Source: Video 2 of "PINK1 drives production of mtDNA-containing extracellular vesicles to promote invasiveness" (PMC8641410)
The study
The authors work with MDA-MB-231 human breast cancer cells in culture and study the release of extracellular vesicles, what these carry, and how they affect other cells. One part looks at late endosomes and mitochondria in living cells, and at the kinase PINK1, known for its role at damaged mitochondria.

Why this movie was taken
It is one of four matching conditions (control or PINK1 siRNA, each with vehicle or the mitochondrial uncoupler CCCP). This one is PINK1 siRNA with vehicle only (label "siPINK1 DMSO"); DMSO was added 1 h before imaging. Green is GFP-CD63, marking late endosomes/multivesicular bodies; red is DsRed-mito, marking mitochondria. Single panel, Airyscan confocal, the two channels imaged separately, 37°C, cells on fibronectin-coated glass. One frame every 0.59 s, 500 frames, about 295 s in all; played at 30 frames per second. No clock or scale bar is visible in the first and last frames.

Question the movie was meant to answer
In a cell with PINK1 knocked down and no uncoupler, how do the CD63-positive structures and the mitochondria behave over time, and how are they placed relative to each other?

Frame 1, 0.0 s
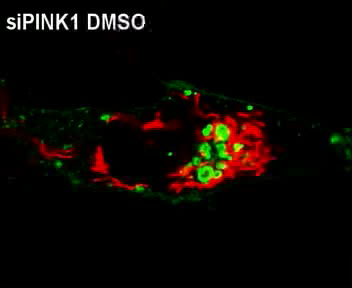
This MDA-MB-231 cell keeps most of its late endosomes beside its nucleus, packed among mitochondria. GFP-CD63 outlines several large endosomes as rings, as expected for a tetraspanin in the limiting membrane; their dimmer centres don't reveal whether they hold intraluminal vesicles. Smaller CD63 carriers sit near the cell edge and in the extensions, and faint CD63 along the margin is probably plasma membrane. The large dark area beside the cluster is probably the nucleus, with a few mitochondria lying along it.

In other work, late endosomes move on microtubules by dynein and kinesin, and either fuse with lysosomes or release their vesicles as exosomes at the cell surface. Healthy mitochondria import and degrade PINK1; on depolarised ones it accumulates and triggers mitophagy. With PINK1 depleted and only DMSO added, this cell is the no-uncoupler baseline, testing how the two organelles move and associate without that kinase.

At this moment the mitochondria form a dense, partly unresolved mass pressed around the endosomes, with thin filaments reaching outward, so the network isn't wholly fragmented. Mixed signal at some borders shows close apposition, but can't establish contact or cargo transfer, especially as the channels were imaged separately. DsRed-mito reports shape and position, not membrane potential.

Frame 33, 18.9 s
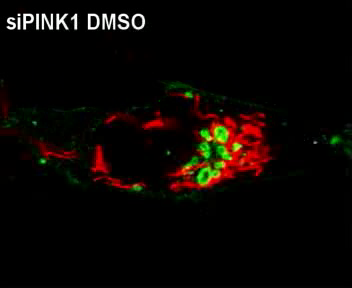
The cell's two endosome populations are behaving differently: the large perinuclear endosomes hold their places, while small CD63 carriers near the periphery travel. One carrier stays at the tip of a mitochondrion beside the nucleus, only jittering, through about 15 s. It then slides off the tip and away along the nuclear rim, fading as it goes, and is almost gone by 19 s while the mitochondrion stays put. A directed departure suggests a motor-driven run that also carries it out of the focal plane; nothing here shows fusion with the plasma membrane. Another carrier, at the cell margin, also disappears late, yet two others remain beside mitochondrial filaments throughout, so these associations can be brief or persistent.

In the cluster, the lower large endosome becomes more oval. Beside the upper large endosome, a two-lobed neighbour swings its smaller lobe from its upper to its lower side, and their join narrows by 18-19 s; fission, or two docked endosomes rolling apart, would look like this. The mitochondria barely rearrange and show no clear wave of fragmentation, so over these 19 s PINK1 depletion without uncoupler leaves small-carrier traffic active.

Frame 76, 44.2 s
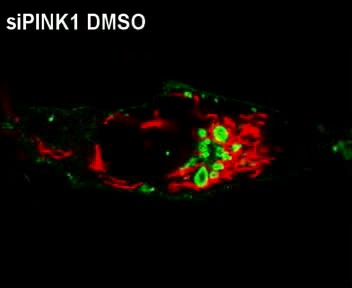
The carrier that left one mitochondrial tip probably turns up at another. CD63 brightens again on the nuclear rim at 20 s, farther along the path on which the earlier carrier faded, and by about 24 s it sits by the tip of a second mitochondrion. It lingers there with small shifts, closes on the tip at 39-41 s, then retreats toward its starting side and fades almost in place by 44 s. The fading fits loss of focus better than fusion with the plasma membrane, though identity across the first gap is inferred. A late endosome may thus visit mitochondria in turn.

The carrier at the lower filament's end receives a visitor. An elongated CD63 carrier lies between mitochondrial strands of the mass until about 31 s, crosses the gap in roughly 2 s and attaches at 33 s. The two are inseparable by about 37 s, and CD63 stretches back toward the cluster by 44 s; docking and fusion would look alike. The carrier on the upper filament stays.

In the cluster, the small lobe of the two-lobed endosome becomes a separate body by about 21 s. The lower large endosome goes from oval to teardrop, probably pulled by motors or squeezed by neighbours. The mitochondrial mass again changes little.

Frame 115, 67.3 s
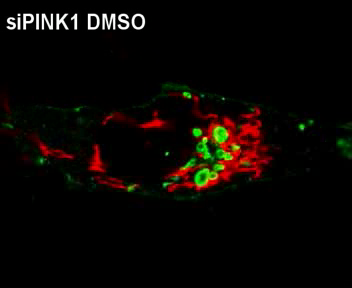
The elongated CD63 carrier that had joined the carrier on the lower mitochondrial filament appears to leave again. It draws out toward the endosome cluster by 48 s, detaches by about 50 s, and by 52 s lies back among the cluster's mitochondria, near where it started, where CD63 persists through 67 s. Having joined only about 15 s earlier, it has probably undocked; tubule pulling and fission after a true fusion would look the same. A rounded part stays at the filament and settles back over the mitochondrion, and a small punctum moves up to it and is no longer separate by about 61 s.

In the opposite extension, two carriers run toward the cell body one after the other, a dim one by about 58 s and a brighter one by 61 s, and stop side by side. A third, small one reaches them at about 63 s, and then the group barely moves. Successive cargos stopping at one place suggest a shared track or obstacle there.

In the cluster, one endosome starts to drift from its neighbours toward the nucleus. The lower large endosome relaxes from teardrop to a broader oval against a smaller neighbour; both rims remain distinct, so this looks like docking or crowding rather than fusion. Mitochondrial ends at the outer edge of the mass curl and shift, without general fragmentation.

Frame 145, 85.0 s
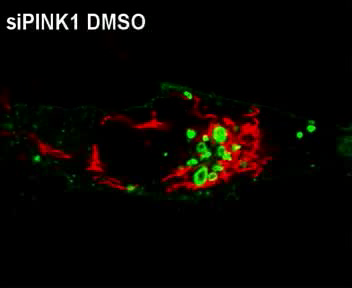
Inward transport along the extension on the far side of the endosome cluster now looks stop-and-go. A third, larger CD63 carrier appears distal to the other two by 69 s, creeps inward through about 83 s, then breaks into a run and is drawing level with the outer of the pair at 85 s. Such a long pause and sudden run suggests a cargo that engages dynein intermittently along a microtubule, although the track isn't visible. The pair barely advances meanwhile. No mitochondria are visible around these carriers, so they can pause without a visible mitochondrial partner.

The elongated CD63 carrier that left the lower filament edges toward the cluster until 79 s and is gone by 82 s. It may have joined an endosome there or left focus; no fusion is resolved. The carrier it left behind remains on the filament.

In the cluster, the endosome nearest the nucleus drifts steadily toward it, and the lower large endosome narrows again, its rim still separate from its neighbour's. The mitochondrial mass again shows no clear fragmentation.

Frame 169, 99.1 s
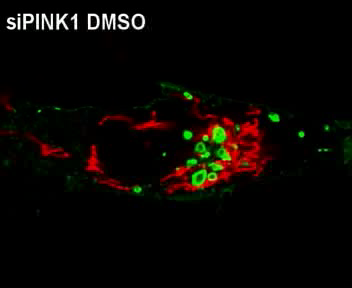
Late-endosome traffic in the extension on the far side of the endosome cluster is now clearly carrier by carrier. Between 85 and 87 s the larger CD63 carrier appears to run inward past its stationary neighbour, then takes about 12 s to creep a similar distance toward the mitochondrial mass. A burst then a crawl suggests dynein pulling against drag, tethering or opposing kinesin. A smaller carrier ahead of it comes and goes alongside and is no longer separate by 97 s; overlap, docking or fusion could explain this. Farther out, another carrier moves outward after 90 s, so transport here runs both ways, while the bypassed neighbour barely shifts.

The carrier at the lower mitochondrial filament slides partly off the tip and now shows a rounded CD63 rim beside it: overlap has fallen, but proximity remains. In the cluster, the lower large endosome broadens again, and the endosome nearest the nucleus edges closer to it. The mitochondria show no general fragmentation.

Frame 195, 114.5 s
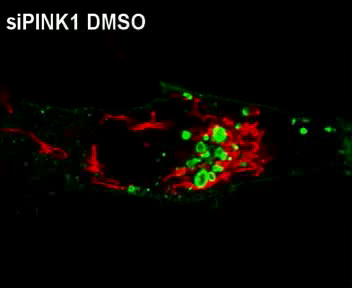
The CD63 carrier that was crawling inward along the far extension now resolves into two parts with different fates. By about 101 s, CD63 signal overlaps an isolated mitochondrion at the outer edge of the mass while a smaller carrier stays behind. The inward signal then appears just beyond that mitochondrion, dim, and brightens there by 114 s, probably the same endosome leaving and re-entering focus. The smaller carrier pauses until about 108 s, then runs outward and by 110 s meets another small carrier that had appeared farther out. They overlap for about 3 s and are separating at 114 s. Separate fates here favour docking or overlap over fusion in the earlier merging, though fusion followed by fission remains possible.

In the cluster, a triangular endosome loses its pointed corner as a small CD63 punctum becomes distinct beside it from about 104 s. This could be budding, or a neighbour moving clear.

The carrier at the lower mitochondrial filament flattens, then slides back onto the tip, so its looser association was reversible. The main mitochondrial mass still shows no general fragmentation.

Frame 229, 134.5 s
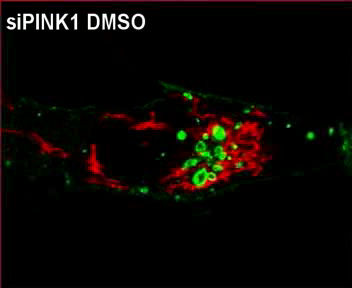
The CD63 carrier that had stayed with the lower mitochondrial filament finally parts from it, just after another carrier joins it. A small CD63 punctum that had been parked in the gap toward the cluster closes in from about 118 s and reaches the carrier at 121-122 s. By 124 s the carrier, with a small bright lobe on it, has moved toward the cluster by more than its own width, leaving a gap that persists while the mitochondrion stays in place. Fresh motors brought by the punctum, loss of a tether, or coincidence could each explain a departure after roughly two minutes; simple proximity without a tether would look similar.

In the far extension, the large round carrier that was bypassed earlier moves a short way outward until about 121 s, then stalls, while its smaller neighbour drifts slightly inward. Opposing motion so close together suggests that motor engagement is set carrier by carrier.

The endosome nearest the nucleus edges closer, slowing after about 124 s, and the lower large endosome keeps flexing without dividing. Beyond the nucleus, a mitochondrial loop flattens into a line after about 124 s, probably by bending or tilting. The main mitochondrial mass remains unfragmented.

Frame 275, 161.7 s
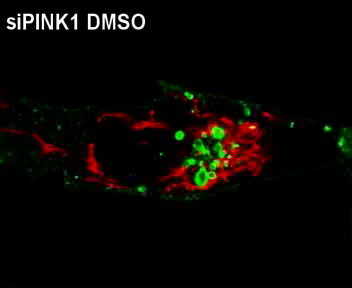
Late-endosome transport in the far extension now runs mainly outward, but with a reversal. The large CD63 carrier that had stalled runs distally from about 135 to 142 s, with a thin CD63 projection pointing ahead of it for much of the way, and draws level with a smaller carrier farther out. It slips back until about 146 s, then advances again and is no longer separable from the CD63-rich distal region by 162 s. That smaller carrier drifts slightly inward meanwhile. The projection suggests membrane pulled at the leading end, probably by kinesin, and the slip suggests opposing pull or release; nothing shows whether the carrier docks, fuses or merely overlaps at its destination.

Mitochondria can also change these associations by moving. An isolated mitochondrion at the outer edge of the mass slides outward until about 148 s, then partly returns, while the CD63 carrier beside it stays and elongates, leaving a gap. By 148 s CD63 overlaps a mitochondrion elsewhere in the mass and remains there, suggesting new apposition, though stacking in depth would look alike.

At the lower filament the earlier departure wasn't final: the carrier swings back toward the tip by 139-143 s and then hovers nearby. The main mitochondrial mass still shows no fragmentation.

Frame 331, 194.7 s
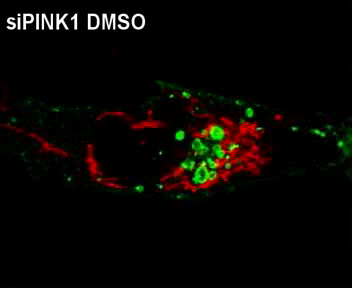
CD63-mitochondrion pairings are again changing from both sides. The CD63 carrier that overlapped a mitochondrion in the mass since 148 s holds there through 194 s, then within a second lies at the mass's outer edge, suggesting a sudden run after a long pause. Nearby, the isolated mitochondrion stretches outward around 170-178 s, then appears as a compact dot by 195 s, widening its gap from the almost stationary carrier. Recoil after pulling, or tilting end-on, would explain that shape; one organelle rounding isn't evidence of general fragmentation. Meanwhile, a small carrier appears by 167-173 s near a lower mitochondrial end and stays, a possible new association.

The endosome nearest the nucleus drifts toward the cluster until about 178-184 s, then returns, so its earlier approach to the nucleus wasn't one-way. The lower large endosome gains a small CD63 lobe by 189 s, perhaps budding or a docked neighbour.

In the far extension, a carrier makes a round trip: it runs inward from beside the CD63-rich region at 169-171 s, pauses about 6 s near a smaller carrier, then runs back out by 181 s. On reconstituted vesicles, dynein and kinesin oppose each other during such pauses before a reversal (PMC10662051).

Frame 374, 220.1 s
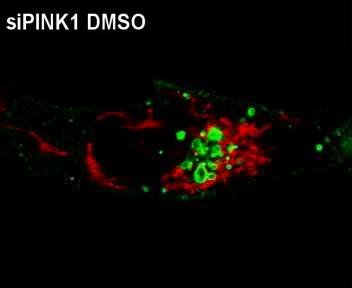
Two mitochondria lying along the nucleus close the gap between them and read as one arc by about 200-206 s. A CD63 punctum sits at their junction until 195 s and then disappears from it. End-to-end alignment or fusion could make the arc; matrix exchange isn't reported.

In the far extension, a clump of touching CD63 carriers comes apart at about 208 s. One part runs inward toward a smaller carrier by 210 s and is back out by 213 s, so these were separable endosomes. Later a large round carrier moves inward from the edge of the CD63-rich region between 217 and 220 s, a dynein-like run. Nearer the mass, the smaller carrier holds almost still until about 216 s, then dims as the isolated mitochondrion elongates toward it; that mitochondrion's compact shape at 195 s was therefore temporary.

The carrier at the mass's outer edge leaves by about 209 s. A mitochondrial end beside it extends outward from about 206 s and keeps its reach; shared track use is possible, but towing isn't shown.

At the lower filament, the hovering carrier swings toward the tip around 212 s, then away. The lower large endosome stays drawn to a point while its small neighbour keeps a distinct rim. The main mitochondrial mass remains unfragmented.

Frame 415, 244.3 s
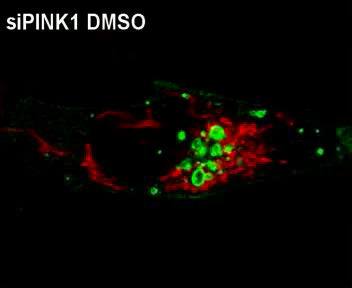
The CD63 carrier near the upper cell margin probably gains a partner and changes shape. The dim punctum beside it closes in and is attached as a second lobe by 226 s. The body then rounds up, shifts outward by 228 s and loses some of that ground; a small lobe shows on its outer side from about 233 s, and by 240 s it stretches parallel to the margin. Docking or fusion followed by motors drawing the membrane out would explain this.

The isolated mitochondrion just outside it resolves into two beads from about 229 s, with a small CD63 carrier against the outer bead at 231-232 s. The beads draw together at 237-239 s and part again by 241 s. Pinching or tilting would do this; fission isn't established, nor any role for the endosome.

At the lower filament, the hovering carrier drifts toward the cluster until about 238 s, then swings partway back, which fits a loose tether or alternating motors. The carrier in the far extension barely moves.

Within the mass, a small ringed carrier holds until 236 s and is gone by 244 s. A mitochondrial piece reaches beyond the outer edge from about 236 s and looks separate by 244 s; an out-of-focus bridge would look like fission. The lower large endosome relaxes from teardrop to oval.

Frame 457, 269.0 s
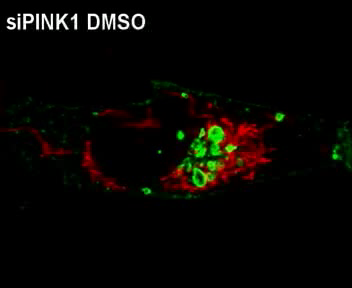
Opposing late-endosome traffic now seems to share a route along the upper cell margin. The two-lobed CD63 carrier moves outward by 252 s, slips back by 257 s, then advances again and holds from 261 s as a compact endosome, so its lengthening was reversible. It stops where the isolated mitochondrion lay, and faint mitochondrial signal now flanks it, suggesting new apposition, although much of that mitochondrion has left view. Meanwhile a small carrier from the far extension heads inward, meets the larger one at 257 s, and a similar punctum lies past it by 261 s, then farther in. If it is the same carrier, dynein- and kinesin-driven cargos probably passed on neighbouring tracks.

In the cluster, the small body beside the upper large endosome draws out short CD63 projections from about 254 s and is irregular by 260 s, as membrane pulled by motors or by adhering neighbours would be; no piece is seen to leave.

The large round carrier in the far extension ends its pause, moving outward until it reaches the CD63-rich distal region by about 257 s. At the lower filament, the hovering carrier returns partway toward the tip by 252 s, then stays, still separated from it.

The mitochondrial piece outside the mass disappears by 257 s, leaving fission unresolved; the main mass remains unfragmented.

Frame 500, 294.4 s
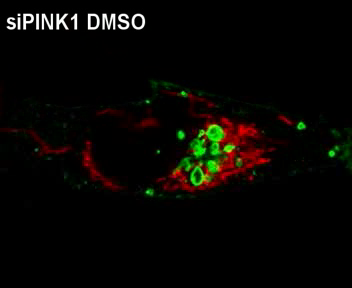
A late endosome runs outward along the upper cell margin while a mitochondrion reaches out behind it. The CD63 carrier holds until 273 s, advances fastest at 277-278 s, recoils slightly, then moves on and stops by about 286 s. The mitochondrion behind it brightens and extends mainly at its leading end, which nearly touches the carrier at 282 s; its rear end advances only a little, by about 289 s, and a narrow gap remains. The carrier travels well over twice as far as the mitochondrion's tip, so they don't move as one unit. A stretching tether, parallel kinesin-driven transport, or the mitochondrion's return to focus would each fit.

In the far extension, a round carrier moves inward from the CD63-rich region until 281 s, snaps back by 286 s, then moves inward again, as expected if opposing motors compete. The carrier near the lower filament drifts slightly toward the cluster without regaining the tip.

The perinuclear endosomes keep their places while the lower large one flexes, and the mitochondrial mass remains unfragmented. Across this movie, PINK1-depleted, uncoupler-free conditions permit active traffic and mostly changeable endosome-mitochondrion proximity; PINK1's contribution requires comparison with the control cells.

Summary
This PINK1-depleted cell keeps large CD63-ringed late endosomes beside the nucleus, packed into mitochondria, while smaller carriers move through the periphery. Dynein and kinesin, known from other work to move such cargo on microtubules in stop-and-go, two-way fashion (PMC9845747), probably drive the pauses, runs and reversals; neither motors nor tracks are visible here.

One carrier left a mitochondrial tip at 16 s and probably reached a second mitochondrion by 24 s. At the lower filament, a carrier was joined by an elongated visitor from the mass at 33 s, which apparently left again by 50 s; it parted from the tip at 121-124 s, just after a punctum reached it, then hovered nearby. In the far extension, carriers ran inward at 83-87 s, outward at 135-142 s, and one went in and out at 169-181 s. Most clustered endosomes held their places, but one left its neighbours from about 45 s and lay over or beside the nucleus by 134 s. The lower large endosome repeatedly flexed without resolved fission. The main mitochondrial mass remodelled locally but never visibly fragmented.

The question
The movie answers this partly. Without PINK1 or uncoupler, small CD63 carriers remain mobile, mitochondria are comparatively stable, and the two lie close together in two ways: a crowded perinuclear mass (0–294 s) and individual peripheral pairings. Some pairings last: a carrier stays beside the upper filament at 0, 67, 134, 220 and 294 s. Others end or change, as at the lower filament (present at 67 s, parted at 134 s). In the paper's matching movies, the control cell without uncoupler also has filamentous mitochondria around ringed endosomes, whereas both CCCP cells, with and without PINK1 siRNA, have mostly rounded, separate mitochondria; the filamentous form here is therefore what one expects without uncoupler. Single-plane imaging with separately acquired channels cannot prove contact, tethering or cargo transfer. The mitochondrial signal also dims by about 40%, probably bleaching, so weaker overlap late on doesn't show separation. One cell per condition cannot show what PINK1 contributes, nor are vesicle secretion or membrane potential reported.

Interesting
First, two mitochondria along the nucleus, separate at 0 and 67 s, form an apparently continuous arc by about 206 s that remains at 294 s; a CD63 punctum sat at their junction until 195 s. This could be fusion, or end-to-end alignment in one plane. The shape change is fairly certain, fusion is not; photoactivated matrix GFP spreading through the arc would test it.

Second, small carriers repeatedly meet, stay together for seconds to tens of seconds and part: the visitor at the lower filament (33–50 s) and a pair in the far extension (110–114 s). The meetings are fairly certain; whether membranes fuse is not. Differently coloured CD63 populations would show mixing. The endosome and mitochondrion moving outward at 273–290 s are weaker evidence of shared transport, since the carrier went much farther and the mitochondrion mainly extended or refocused.

Third, one large endosome leaves the cluster for the nuclear region and then stays near there. Its displacement is clear, its cause a guess: pulling toward a nuclear groove, or sliding above or below the nucleus. Imaging in depth with nuclear and microtubule labels, plus dynein inhibition, would distinguish these.

